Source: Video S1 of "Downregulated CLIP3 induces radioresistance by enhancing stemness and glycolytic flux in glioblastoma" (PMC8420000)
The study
The authors use human glioblastoma cell lines, patient-derived glioblastoma stem-like cells and mouse xenografts to ask how tumour cells respond to ionizing radiation. They study two proteins, Spy1 and CLIP3, and their possible links to stemness, glucose metabolism and the glucose transporter GLUT3.

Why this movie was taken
It belongs to a set of six live-cell movies, three in U87MG and three in T98G cells: one with no treatment named, one after radiation (6 Gy) and one after CLIP3 knockdown by siRNA. This one is U87MG with no treatment named, so it is presumably the untreated control. The cells stably express GLUT3 tagged with GFP, shown here in greyscale; brighter means more GLUT3-GFP. They were grown on glass-bottom dishes and imaged with an LSM 800 confocal microscope at 37 °C. There is one panel, with no clock or scale bar in the frames seen; the frame interval and total time are not known.

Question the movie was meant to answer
Where is GLUT3-GFP in these cells, and does it move or change over time without treatment?

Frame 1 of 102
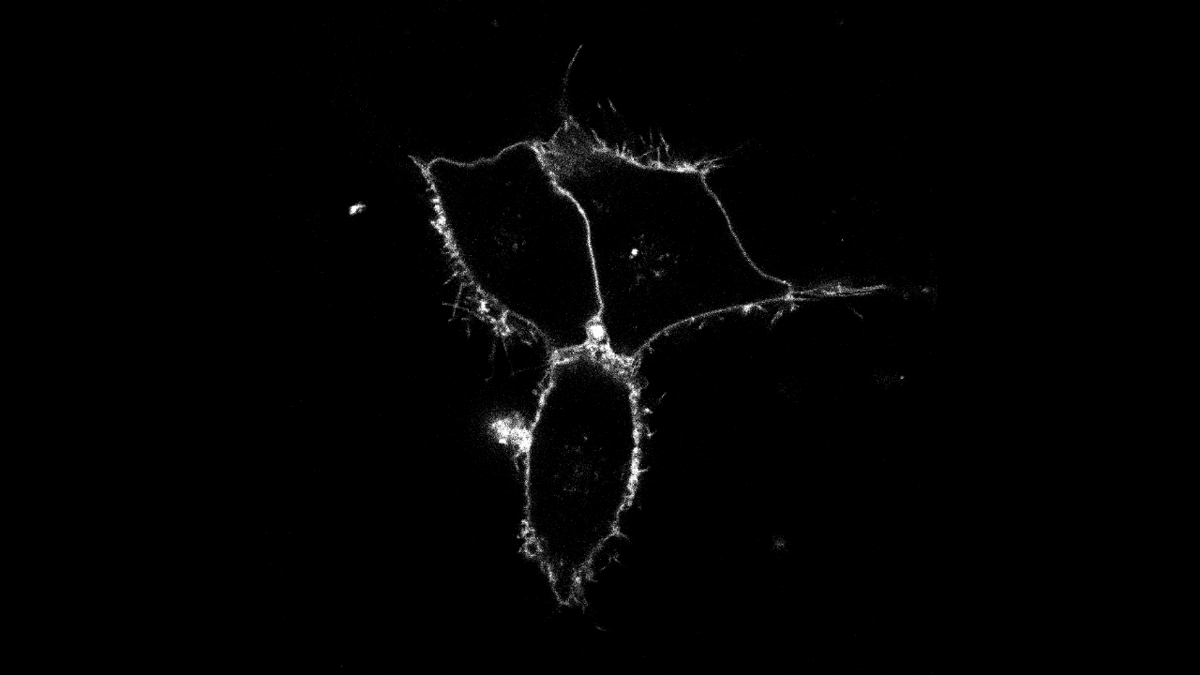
These three touching U87MG glioblastoma cells hold most of their GLUT3-GFP at the plasma membrane, where the transporter can do its job: letting glucose run down its gradient into the cell. GLUT3 has a high affinity for glucose, which in other work helps tumour cells feed glycolysis when sugar is scarce. Like other membrane proteins, it is made in the ER, passes through the Golgi and reaches the surface in vesicles; endocytosis can take it back, and endosomes recycle or degrade it. The surface pool therefore reflects a balance of delivery and removal, which the sister movies test with radiation and CLIP3 knockdown.

Here the balance favours the surface: GLUT3-GFP outlines each cell and its fine, filopodia-like protrusions, while the interiors are dark except for faint puncta, probably endosomes or Golgi, and one bright spot in the upper right-hand cell. The signal is stronger where cells meet, but two apposed membranes lie there, and folds also stack membrane, so this need not mean denser transporter. A bright mass on the lower cell's flank could be a ruffle, blebs or attached cell fragments. One frame cannot show turnover; the coming frames can show whether the membrane pool persists.

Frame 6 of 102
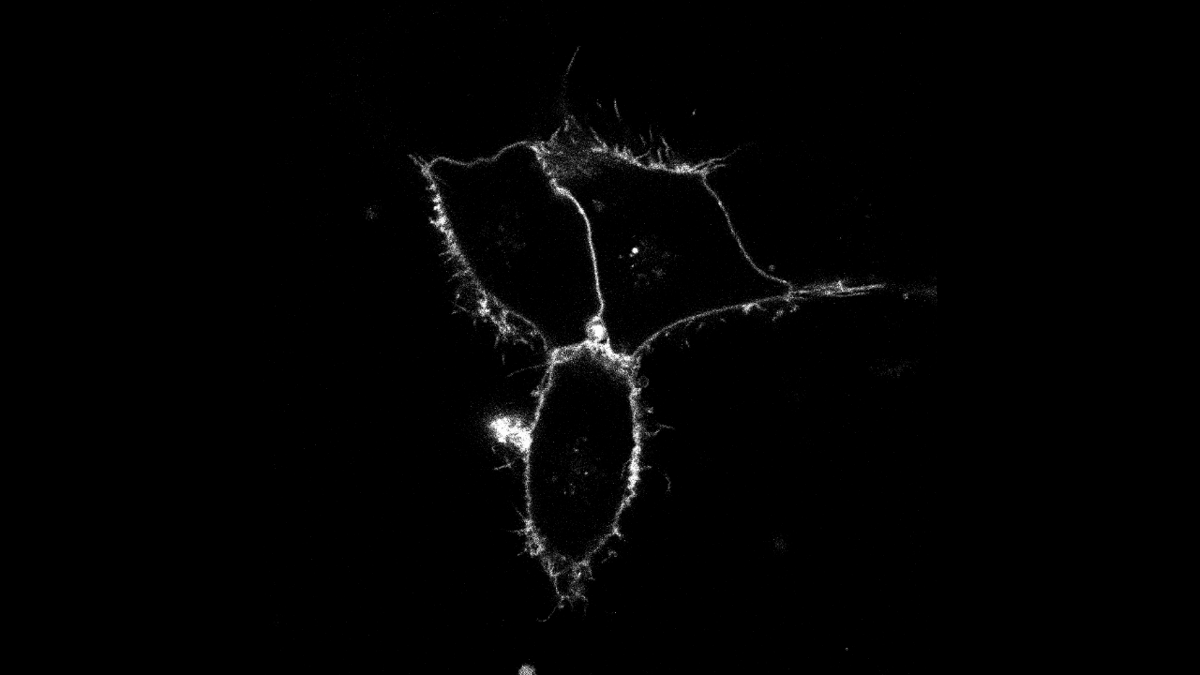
The cells keep their GLUT3-GFP at the surface while continuously reworking the fine protrusions that carry it. Cell outlines and contacts barely move, yet the long filopodia-like threads on the left-hand cell's lower flank shorten or disappear over the first few frames, a thin process persists near its contact with the lower cell, and the lower cell shows new threads on both flanks. Filopodia are typically driven by actin polymerising at the tip against retrograde flow, so transporter in the membrane is probably carried along as they change. Some threads may simply swing out of the thin optical section.

Inside, the bright spot in the upper right-hand cell stays almost in place, so it is probably a slow or tethered compartment, perhaps a late endosome or lysosome. The faint puncta change between frames without building up. The mass on the lower cell's flank changes texture but stays attached, which argues against loose debris without settling its identity. A steady membrane pool could still hide balanced endocytosis and recycling.

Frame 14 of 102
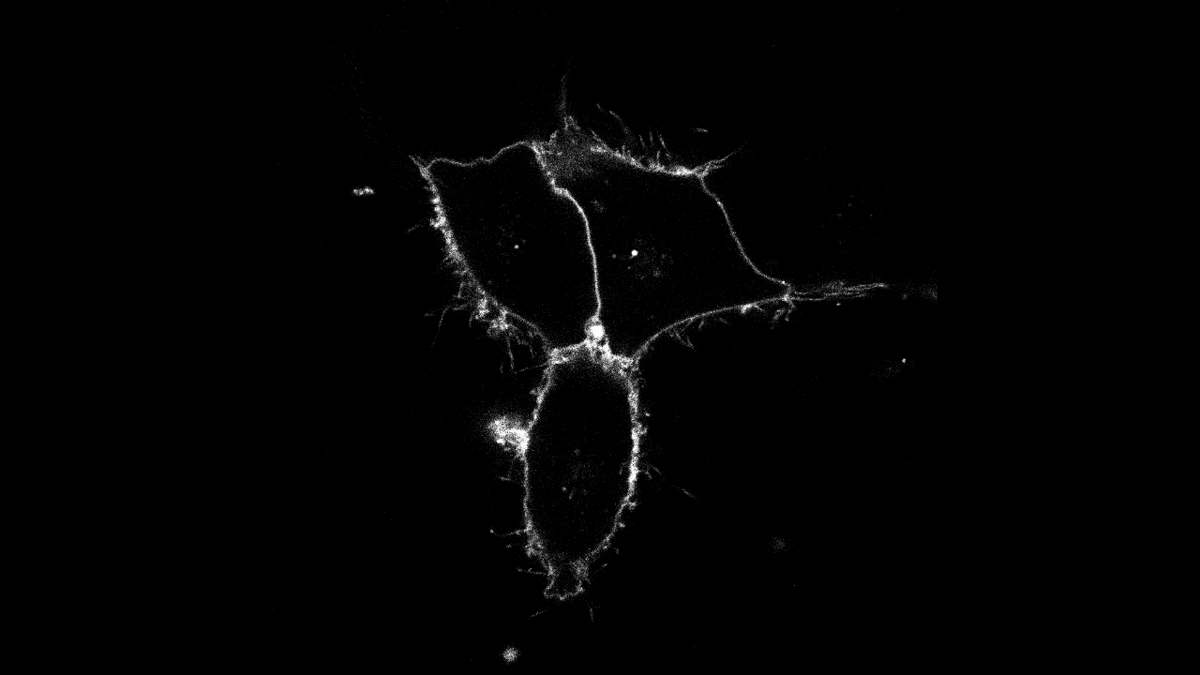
The cells hold GLUT3-GFP at the surface while their protrusions turn over in both directions. The left-hand cell re-extends long, thin threads from its lower flank, clearest in the last few frames, so the earlier loss there was not a lasting withdrawal. Meanwhile, the long process above the upper cells shortens or tilts out of the optical section. New actin-driven growth probably carries membrane and transporter outward, although swinging back into focus could contribute.

The mass on the lower cell's flank becomes less solid and opens into bright strands around a darker hollow, still joined to the membrane. This fits rearranging folds or blebs better than a compact fragment, but does not prove either.

Inside the left-hand cell, a discrete GLUT3-GFP spot appears midway through and then stays nearly still. It may be an endosome gathering cargo or one entering focus; its origin at the surface was not seen. One spot, with outlines still strongly labelled, is no sign of bulk internalisation.

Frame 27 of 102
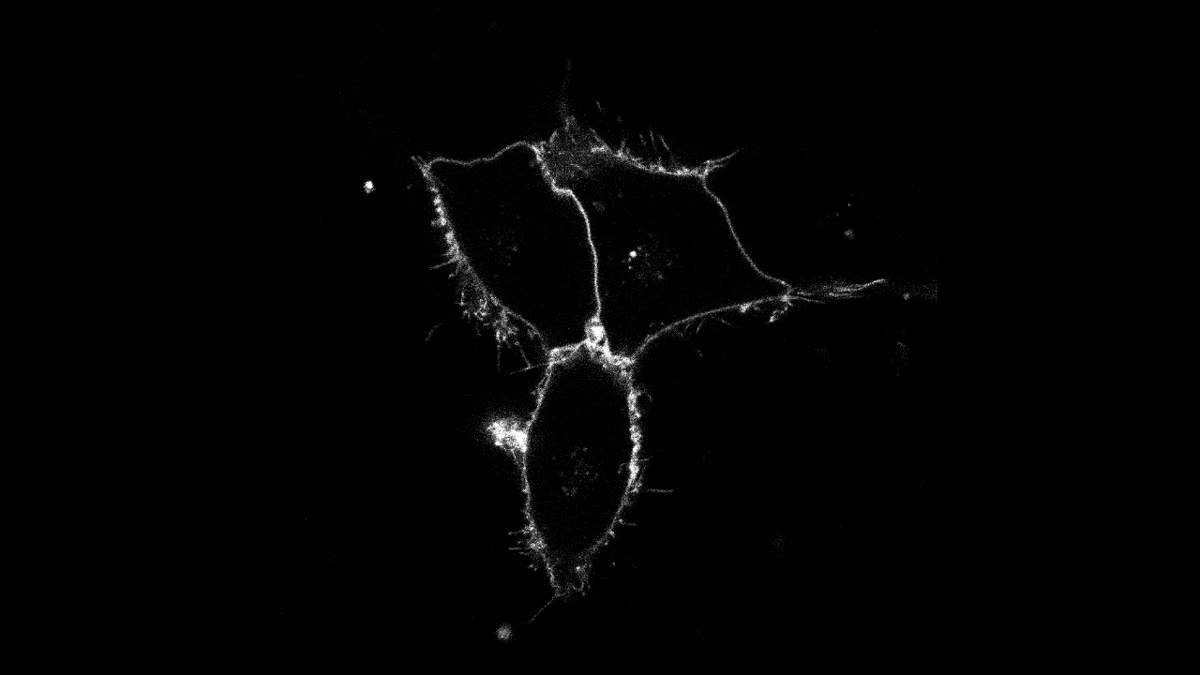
The cells keep GLUT3-GFP mainly at the surface, with no sign of a net shift inward, while the compartments and protrusions carrying it come and go. The spot inside the left-hand cell stays bright and nearly still at first, then drops to a faint trace that holds the same place to the end. A small spot among the lower cell's puncta, visible early in the interval, also fades to a trace in the last few frames. The left-hand trace argues against the compartment having left, and small shifts of the thin optical section probably explain both, though an endosome passing its cargo on or losing GFP fluorescence in an acidic lumen would look similar. The brighter spot in the upper right-hand cell persists, supporting a longer-lived or tethered compartment. The outlines show no matching loss.

The left-hand cell's lower fringe loosens into a lacy band of threads outside a smoother edge, and the lower cell ends with a long thread at its far tip. Actin-driven remodelling probably underlies both. The flank mass dims further, then partly refills its hollow and stays attached, so that opening was temporary, again favouring mobile folds or blebs.

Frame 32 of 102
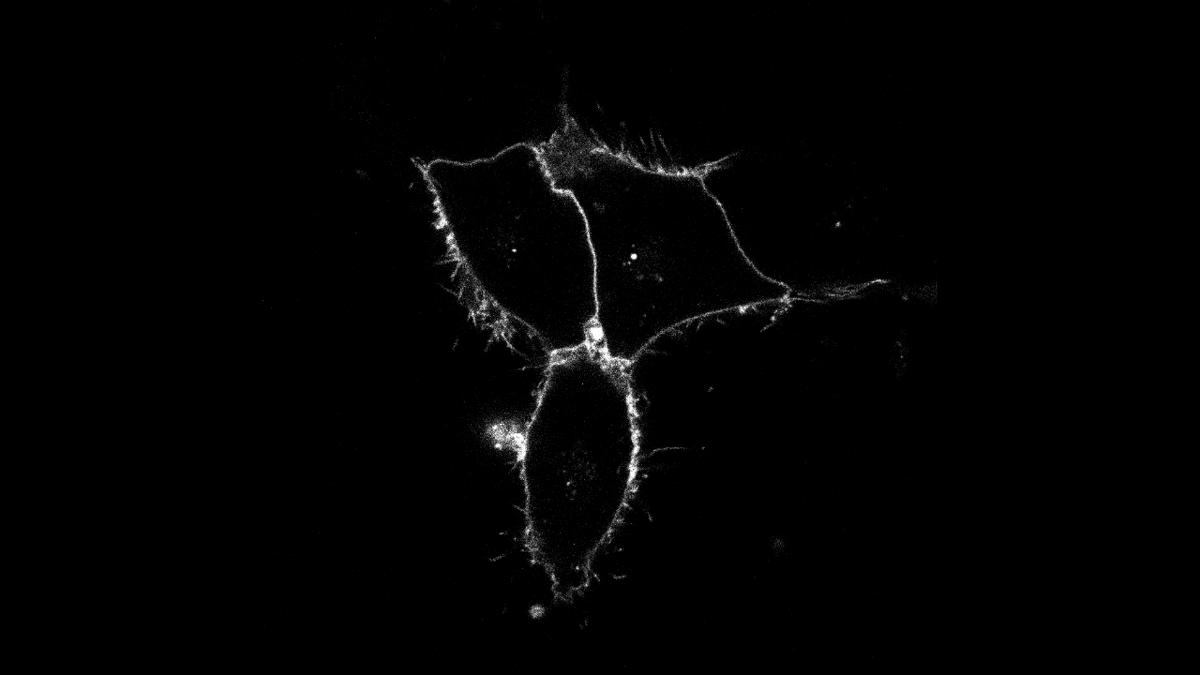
The cells keep GLUT3-GFP at the surface while discrete internal compartments brighten and hold their place. In the left-hand cell, the faint trace left by the earlier spot brightens again over several frames without moving, and the small spot among the lower cell's puncta returns at the same time, close to where it was before. Two compartments in two cells recovering together, each in place, fit a small shift of the optical section better than degradation, quenching or fresh delivery of GLUT3. Both are probably endosomes; no path from the surface is visible and the outlines show no matching loss.

On the lower cell's right flank, a long thread appears, almost vanishes for one frame, then returns in nearly the same place, so swinging through focus accounts for some of the apparent protrusion turnover. At its far tip, the thread disappears while a nearby round, GLUT3-GFP-bearing body moves steadily closer to the cell. A retracting filopodium could be pulling it in, though drift remains possible. The flank mass thins outward but stays bright at its base, suggesting further membrane rearrangement or a shift in focus.

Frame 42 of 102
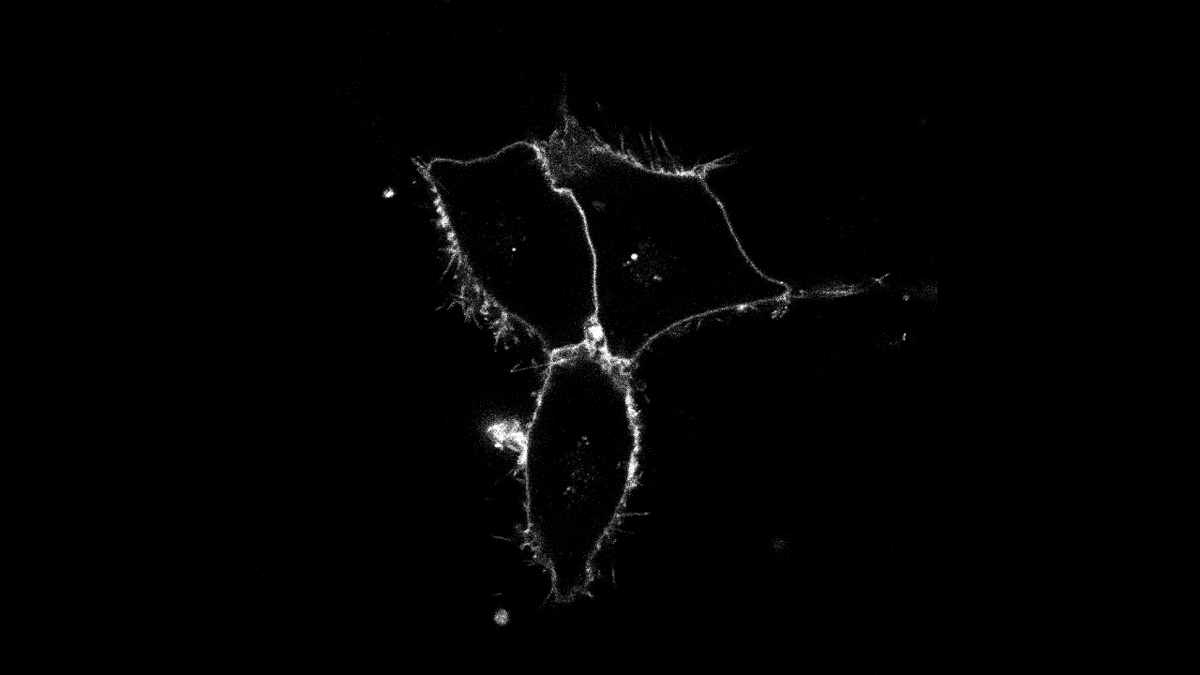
The cells still hold GLUT3-GFP at the surface, and their internal compartments persist without a build-up that would signal net internalisation. In the lower cell, a small group of puncta becomes visible on the side facing its neighbours and remains there, while the earlier spot stays further down. These are probably endosomes moving or coming into focus. The spots in both upper cells also hold their places.

The lower cell's long right-flank thread is not lost at once: it dims, brightens again as a shorter rod in the same place, and is gone only about midway through. That stuttering fits a filopodium tilting through the optical section as it retracts. Threads lower on that flank come and go meanwhile, and one beside its contact with the left-hand cell lengthens, consistent with local actin-driven growth. The flank mass brightens again in its outer part, so its earlier thinning was reversible.

The round body beyond the lower cell's tip now moves away, weakening my suggestion that a filopodium was pulling it in; drift fits better. A second labelled body outside the left-hand cell, in view earlier, comes back into the optical section and changes shape or orientation. Both could be shed membrane or cell fragments, but no release is seen.

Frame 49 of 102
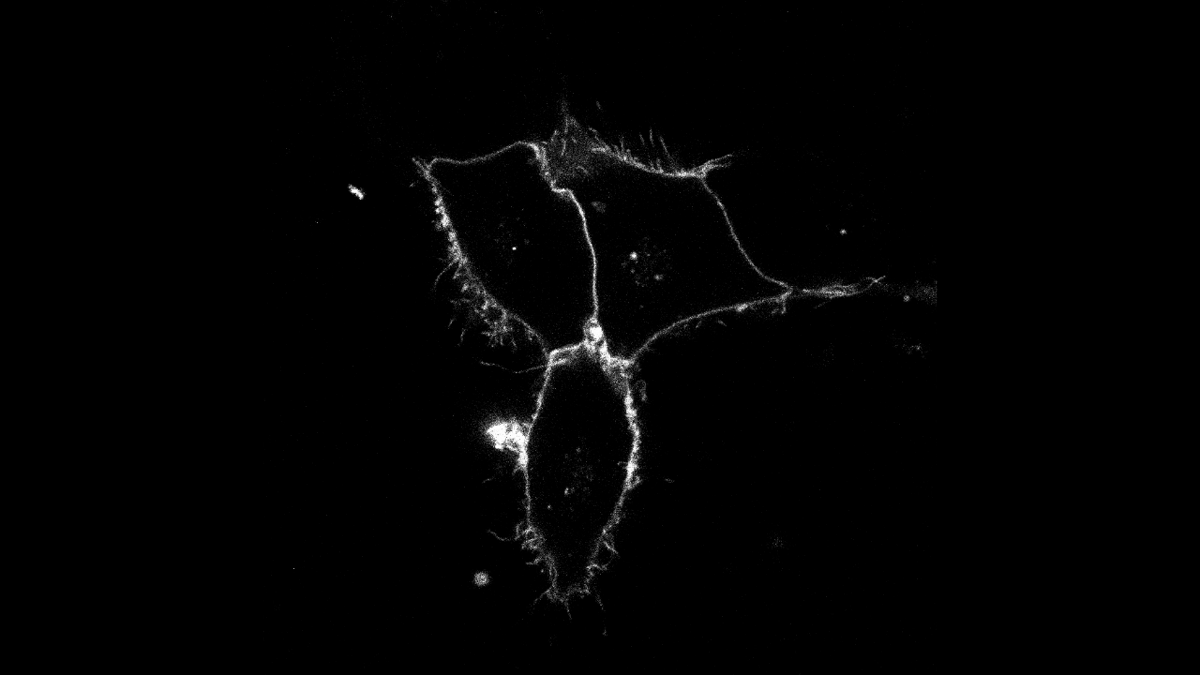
The lower cell keeps GLUT3-GFP at its surface while its protrusions go through a lively round of extension, bending and loss. Beside its contact with the left-hand cell, a short thread keeps its base throughout, a detached outer segment shows briefly, and by midway the two are one long, curved process; growth and tilting into the optical section probably both contribute. Below the upper contact on the other flank, a long thread draws back within a few frames into a small curl. Threads also project from the far tip midway through and are mostly shorter by the end, where others have looped, while the straight right-flank thread fades from view in the last frames. In other cells, twist building up in the actin shaft makes filopodia buckle, coil and sweep (PMC8960877), which could explain the curls, though fluid motion could bend them too.

Inside that cell, the puncta facing its neighbours thin out while the lower spot persists, so the group was less lasting than it seemed. With no matching change at the surface, local endosome movement or focus explains this better than net trafficking. The flank mass brightens and fills in again. Both outside bodies keep shifting while the cells stay put, supporting drift.

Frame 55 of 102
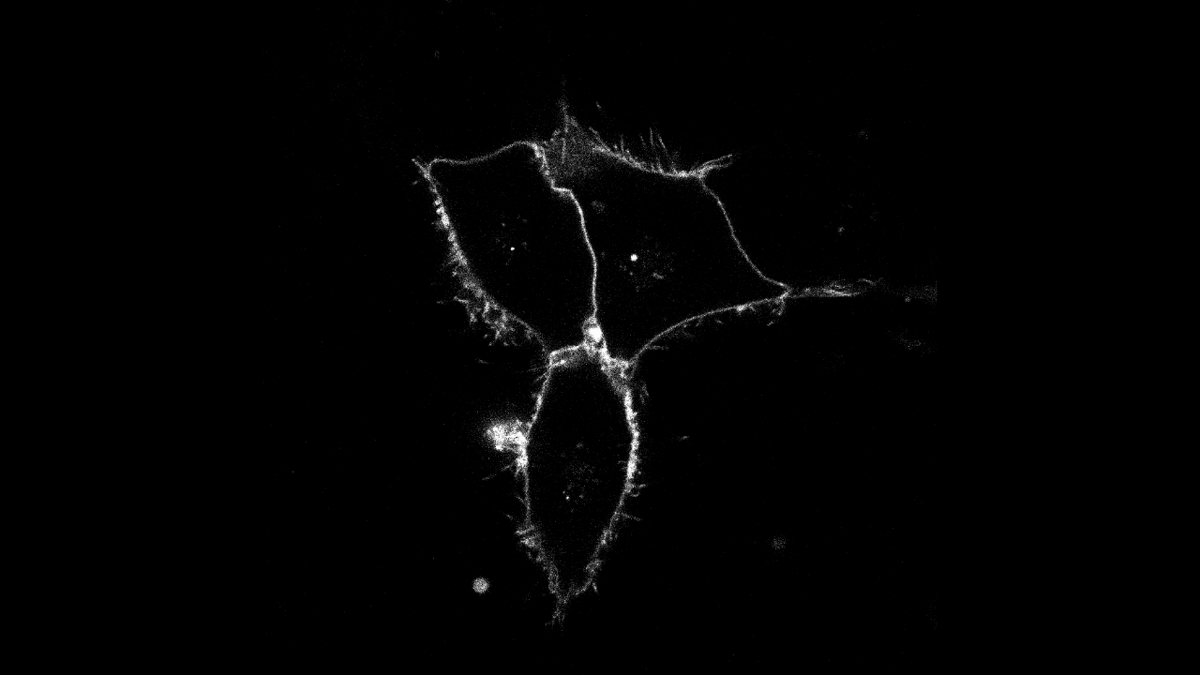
The cells hold their GLUT3-GFP at the surface while pulling in or losing several long protrusions. The left-hand cell carries a curved thread on its mid-flank that is clear, though uneven in length, for most of the interval and then goes within a frame or so. The long process beside its contact with the lower cell fades more gradually, ending as an outer segment with hardly any visible base. That gap points to tilting out of the optical section, perhaps combined with retraction. On the lower cell's right flank a longer thread shows for a few frames and is lost, whereas the straight thread that had faded is back at once in the same place and stays, so its absence was probably tilt rather than retraction.

The lower cell's far tip narrows as its spread-out threads give way to a small tuft, probably local retraction of the membrane edge. Below the flank mass, a once-isolated thread segment now nearly joins the cell, suggesting it was part of a filopodium. The mass itself dims and looks more textured, reversing its recent filling.

The main internal spots stay in place in all three cells, so protrusion loss brings no visible build-up of transporter inside.

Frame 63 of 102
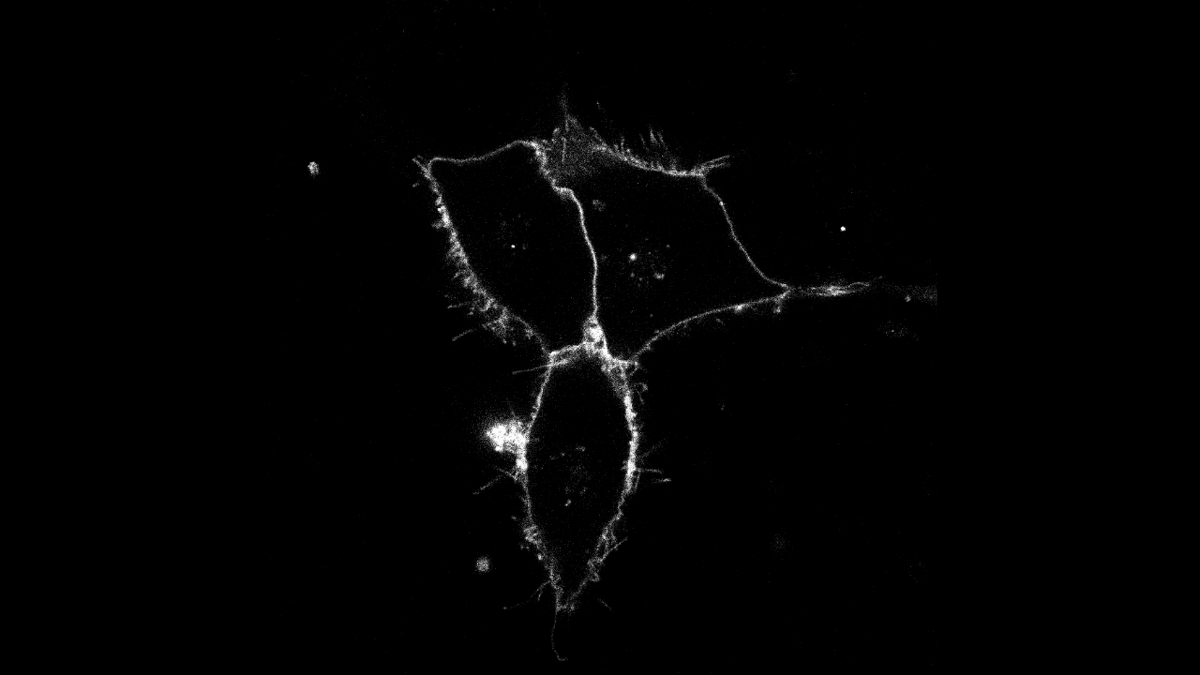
The lower cell swings back toward extending protrusions while GLUT3-GFP stays at the surface, so the recent losses were a passing phase. Beside its contact with the left-hand cell, the detached outer segment and its base are joined again at once into a long curved thread, which confirms they were one process; it then shortens and straightens by the end. The right flank puts out a new pair. At the far tip a side thread appears and later shortens, then a long, thin tail emerges within a frame or two. That speed could reflect actin-driven growth, but an existing thread dropping into the optical section would look just as sudden. The left-hand cell also sends out a straight thread from its lower flank.

The flank mass brightens and fills in again, a short thread stands on its upper side for a few frames, and the threads beneath it lengthen, consistent with active membrane folding there.

Inside, the main spots hold position; the one in the upper right-hand cell looks smaller only at the very end, too briefly to call cargo loss. With the outlines unchanged, protrusion growth shows no visible dependence on these compartments emptying.

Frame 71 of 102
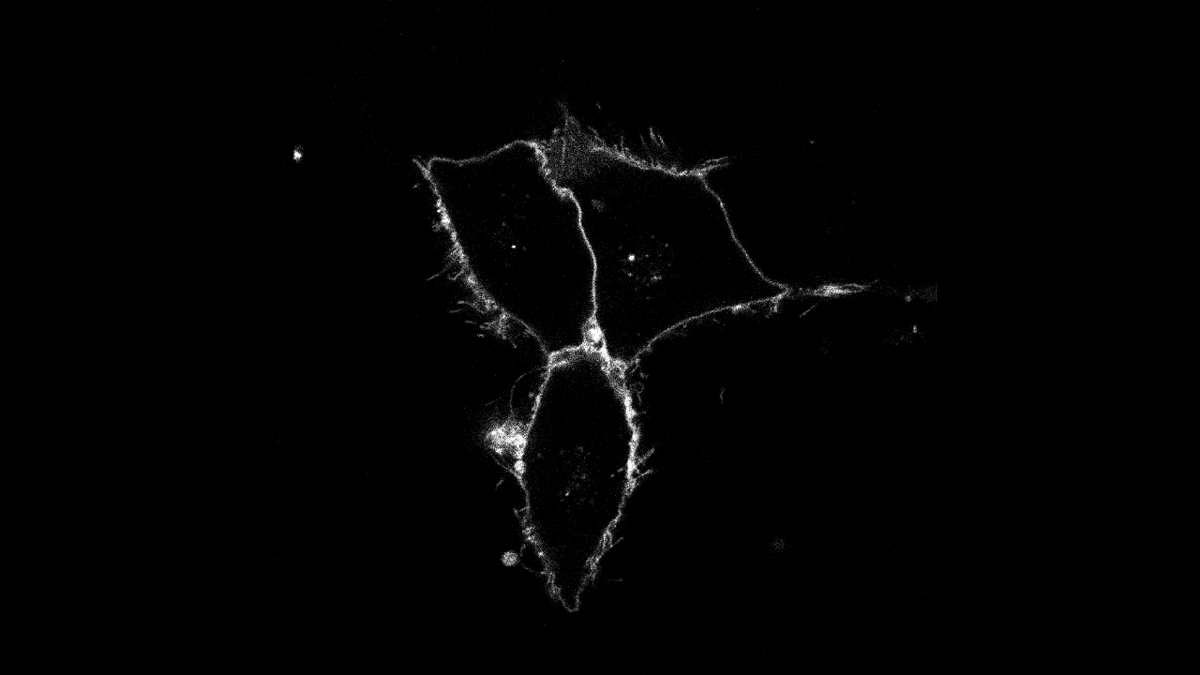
The lower cell keeps GLUT3-GFP at its surface as one long filopodium-like thread lengthens, bends and sweeps along its flank. Beside the contact with the left-hand cell, this thread starts nearly straight, grows into a long curve, then arcs down until its outer end overlaps the flank mass. The gradual swing with its base in place suggests a flexible shaft pivoting after growth, moved by actin forces or fluid; whether it touches the mass is unclear. The far-tip tail is lost within a few frames, leaving a brief small loop, so retraction or tilting out of focus is likely.

The flank mass dims and loosens again, while a rounded, bleb-like bulge stands out at its base. The round outside body moves toward the lower cell's flank and ends beside a curved thread, but capture is not shown.

The upper right-hand cell's internal spot is bright again, so its apparent shrinkage was not cargo loss.

